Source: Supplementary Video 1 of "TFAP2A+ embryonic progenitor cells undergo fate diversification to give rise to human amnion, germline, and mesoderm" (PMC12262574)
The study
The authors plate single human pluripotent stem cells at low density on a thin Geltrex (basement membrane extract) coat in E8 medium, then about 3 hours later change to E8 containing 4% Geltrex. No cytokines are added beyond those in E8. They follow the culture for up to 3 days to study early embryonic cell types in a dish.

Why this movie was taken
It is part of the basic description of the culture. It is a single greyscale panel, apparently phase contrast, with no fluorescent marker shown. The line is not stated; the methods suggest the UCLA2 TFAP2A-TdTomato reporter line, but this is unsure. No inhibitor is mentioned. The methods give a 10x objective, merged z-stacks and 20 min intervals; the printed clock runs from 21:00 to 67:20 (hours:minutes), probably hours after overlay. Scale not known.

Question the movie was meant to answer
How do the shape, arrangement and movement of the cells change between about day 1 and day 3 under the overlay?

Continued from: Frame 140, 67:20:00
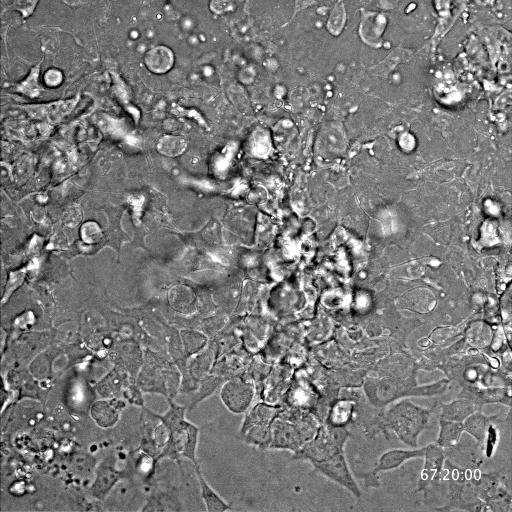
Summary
Pluripotent cells hold together through junctions, grip matrix through integrins and pull with actomyosin; the balance among these probably set the culture's form. At 21:00 two cell groups were joined by a thin, taut cord. By 27:00 they had merged, and the strand thickened by about half before its lower corners tore loose one after the other at 32:00–32:40 while it stayed whole. From about 35:00 it re-extended, and by 45:00 it was anchored at both ends. A dark axial cleft, visible by 38:00–39:00, widened into spaces clearest at 48:00–51:00, consistent with one or more lumens. Thin single cells appeared at the upper end and lower flank from about 45:00, then along both flanks by 52:00–56:00, resembling EMT. Many loose cells divided: five spheres became pairs within single 20-minute steps between 52:00 and 56:00, and more followed, while other loose cells died. Cell cover on the open ground beyond the strand stayed near 12–16% until 51:00, then rose to about two thirds by 63:00 and three quarters by 67:00. The dome-shaped cluster kept a taut edge until 64:40, then loosened with a brief return of tension. At 67:20 a disordered, multilayered core, still anchored at its foot, remained among flat and motile cells.

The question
The cells changed from a few smooth-edged, cohesive groups that moved collectively (21:00–45:00), through a thick strand with internal spaces and the first scattered cells (51:00), to a crowded mixture of core, spread single cells, rounded dividing cells and bodies above the focal plane (62:00–67:20). Movement shifted from collective recoil and extension to individual migration. The movie answers the descriptive question clearly for this field, and a companion recording on the same clock shows a similar passage from compact clusters to loose cells; 21:00, 51:00 and 62:00 show it best. It answers only partly what "under the overlay" does: there is no uncovered control here, and no marker identifies epiblast, mesoderm-like, amnion-like or germ cells. EMT remains an inference from shape.

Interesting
1. The strand thickened, lost its corners, then spread again (27:00–45:00). One corner was regrowing within 40 minutes, so failing tension-bearing adhesions are likelier than a lack of matrix. The order is clear; the cause is a guess. Traction force microscopy, laminin staining, and integrin or myosin inhibition would test it.

2. Axial spaces preceded widespread dispersal (39:00–56:00). Diluted matrix overlays plus BMP4 gave podocalyxin-marked lumens in other work, and those lumens later lost structural integrity (PMC10326346). Lumen-bearing epithelium may shed cells where polarity or basement membrane breaks down. I am moderately confident of cavities, less of any causal link. Staining for podocalyxin, ZO-1 and laminin in confocal stacks, plus live E-cadherin and TBXT reporters, would show whether escaping cells lose polarity first and which fate they take.

3. Out-of-focus bodies changed shape and regrouped, and at least one may have settled as an attached cell (60:00–67:00). They may be living cells crawling through the overlay, an additional route of dispersal. I am moderately confident that some are alive; drift and detachment remain possible. Three-dimensional tracking with a nuclear reporter, a viability dye and fluorescent matrix would decide.

